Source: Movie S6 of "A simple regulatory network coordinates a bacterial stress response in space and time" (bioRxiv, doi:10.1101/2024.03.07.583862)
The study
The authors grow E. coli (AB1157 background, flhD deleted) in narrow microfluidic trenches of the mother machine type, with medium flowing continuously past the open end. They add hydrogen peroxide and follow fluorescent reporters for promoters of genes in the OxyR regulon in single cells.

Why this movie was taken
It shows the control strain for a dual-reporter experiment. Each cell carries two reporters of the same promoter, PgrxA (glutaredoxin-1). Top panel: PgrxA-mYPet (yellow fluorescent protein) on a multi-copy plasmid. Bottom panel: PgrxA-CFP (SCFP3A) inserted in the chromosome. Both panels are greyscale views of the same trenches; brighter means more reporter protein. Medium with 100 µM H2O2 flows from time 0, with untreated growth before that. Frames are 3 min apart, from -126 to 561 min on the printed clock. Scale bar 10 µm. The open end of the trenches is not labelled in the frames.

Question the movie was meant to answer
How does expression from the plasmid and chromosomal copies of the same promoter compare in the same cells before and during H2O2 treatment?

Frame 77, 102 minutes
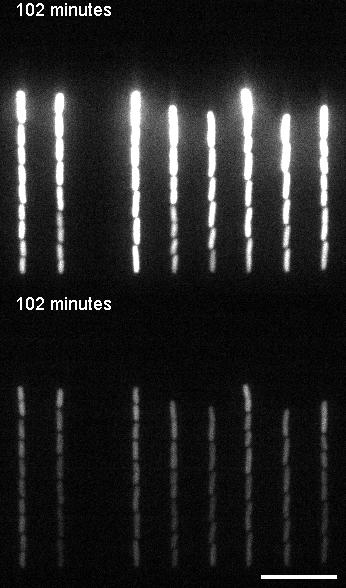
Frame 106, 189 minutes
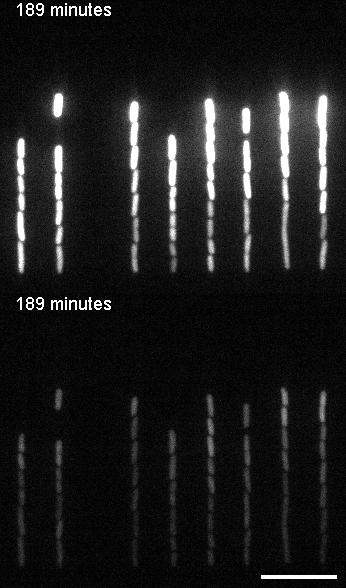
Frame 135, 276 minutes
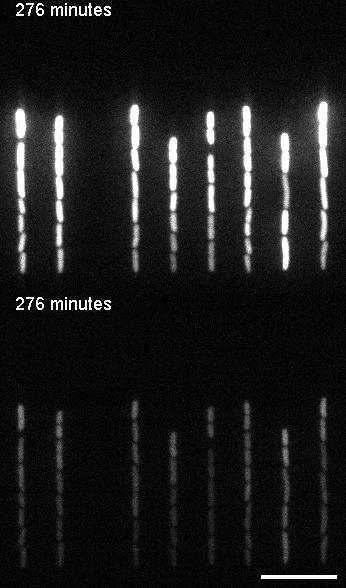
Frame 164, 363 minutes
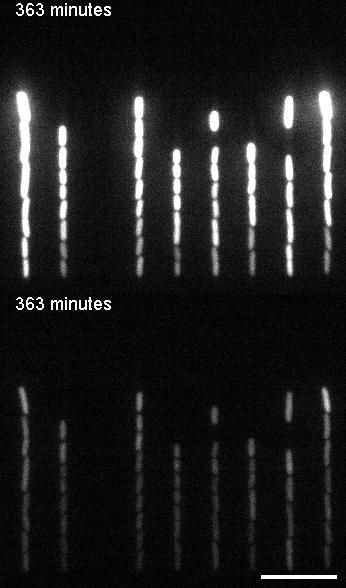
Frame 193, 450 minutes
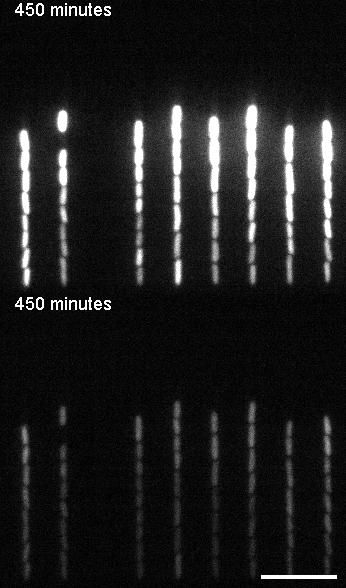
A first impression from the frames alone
A barely growing cell keeps low plasmid mYPet and ordinary chromosomal CFP, even at the open end. Seen: this cell stays near 5 µm until 333 min while its inner relatives resume growth and push it outward. Its mYPet stays clearly below both neighbours, even when it is outermost at 324 min, where peroxide exposure should be highest, while CFP is comparable to other cells'. Dilution cannot keep mYPet low in a cell that hardly grows, so mYPet is probably not being made. Inference: plasmid loss or very low copy number. Arrest and plasmid loss may be linked, for example if the medium contains the plasmid's selective antibiotic (not stated), or the cell may be damaged and have stopped making protein.

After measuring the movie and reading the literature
A stalled, probably dead cell stops making reporters
One bacterium (1 of 434 tracks in this movie) stopped growing during peroxide treatment and both of its glowing reporters stopped rising within about 20 minutes of each other, so it looks shut down or dead rather than like a cell that lost its plasmid.

What cannot be tested comes first: the movie has no viability stain, no plasmid count and no unclipped mYPet, so death and its cause are inferred.

One cell in the seventh trench stops growing while its inner relatives push it to the open end, and its plasmid mYPet is low for its CFP. It is the only stalled track among 434 (cells lodged at the trench mouth not scored).

Tracking it back before the reported window matters most. Between 207 and 231 min it was growing, from 28 to 35 px; its summed mYPet rose about 50%, its summed CFP about 65%, and to 222 min its mYPet/CFP ratio (4.2-4.8) resembled its relatives'. It was evidently expressing from its plasmids. Growth then stopped; mYPet stopped rising near 222 min and CFP near 243 min. CFP was then flat for an hour (-0.008 ± 0.015 grey levels per min).

Washout of the outer cells at 249-252 min gives a built-in test. Both inner cells (2 of 2) raised CFP about 1.8-fold within half an hour, and their mYPet saturated. The stalled cell, nearer the open end, raised neither, and did not respond when outermost from 318 min. So its 'ordinary CFP' is a leftover level. The first reader was right that mYPet was no longer being made, but the same is true of CFP. Both stated refuters are met: both reporters are flat, and 9 of 9 other tracks with a ratio of 3.4 or less grew normally, though 6 of these came from one trench.

Some measurements do not fit neatly. CFP rose 15-20% after mYPet plateaued; mYPet later fell 10-20% and partly recovered. Maturation, clipping, glare, bleaching or acidification could contribute, untested. Growth arrest alone need not stop synthesis: in movie S4's sudden-treatment panel, 13 of 13 stalled trenches kept gaining CFP for tens of minutes before going flat. The conclusion therefore rests on the flat reporters, not on the arrest.

The methods list no antibiotic in the flow medium, which weakens the selection idea. None of the five other movies showed a second isolated case on coarse kymographs.

The source paper does not report this cell; Fig. 6, the only figure of this strain, does not isolate it. The laboratory's 2023 paper, which I opened, already says that this reporter is valid only in live cells, that mother cells stalled for hours are dead by propidium iodide, and that barrier-cell death is hard to score. What remains is one worked, two-reporter example: shutdown is well supported, death likely but unproven.

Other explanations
1. Plasmid loss or very low copy with continuing CFP production, about 0.04. For: low ratio after arrest; mYPet plateaued 15-20 min before CFP. Against: normal ratio during its last growth phase; CFP also flat for an hour while 2 of 2 neighbours rose; 9 of 9 other low-ratio tracks grew normally (6 of the 9 in the eighth file, so not independent lineages). Not testable: plasmid number.
2. Arrest from plasmid-selective antibiotic, about 0.02. Against: Methods list antibiotics for plates and overnight culture, none in the flow-medium recipe. Absence is inferred from the recipe; it is not stated outright.
3. Living, dormant or reversibly arrested cell with synthesis off, about 0.15. Cannot be excluded: it left about 1.7 h after arrest. It is compatible with shutdown and differs only on death.
4. Display artefact, about 0.02. Against: essentially unclipped after frame 127, and length arrest does not depend on brightness. Clipping does hide the neighbours' true mYPet.

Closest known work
PMC10935545 (Cell Rep 2023, same laboratory; opened) is nearest. Same: mother machine, AB1157 background, PgrxA-CFP, 100 µM H2O2. It states that the reporter reads H2O2 only in live cells, that mother cells which stop growing for hours are dead by propidium iodide, and that live and dead barrier cells could not be distinguished reliably because they are pushed out quickly; fewer barrier cells raise inner-cell expression. Differs: here a barrier cell is followed for about 1.7 h after arrest, with plasmid and chromosomal reporters both flat, and without a viability stain. What is left as new: one worked example with two reporters, nothing more.
PMC10899753 (search result only, not opened): single-cell plasmid loss with a toxin-antitoxin plasmid; different mechanism.
PMC6698664 (search result only, not opened): growth arrest and translation under peroxide.

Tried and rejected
Earlier trackers merged cells or used wrong panel offsets (285 in a check); replaced by a septum tracker with offset 294. A check is unreliable after frame 145 (septa lost when the column jumped); survey detections used instead. Neighbour mYPet ratios after frame 129 were dropped because of clipping. The idea that low mYPet/CFP goes with arrest was tested and failed: 9 of 9 other low-ratio tracks grew. The idea that fluorescence freezes as soon as growth stops was not supported in S4, where CFP kept rising for tens of minutes. My earlier S4 kymographs misaligned several lower-panel trenches; the count now comes from a check. Absolute production rates cannot be had from a contrast-scaled movie.

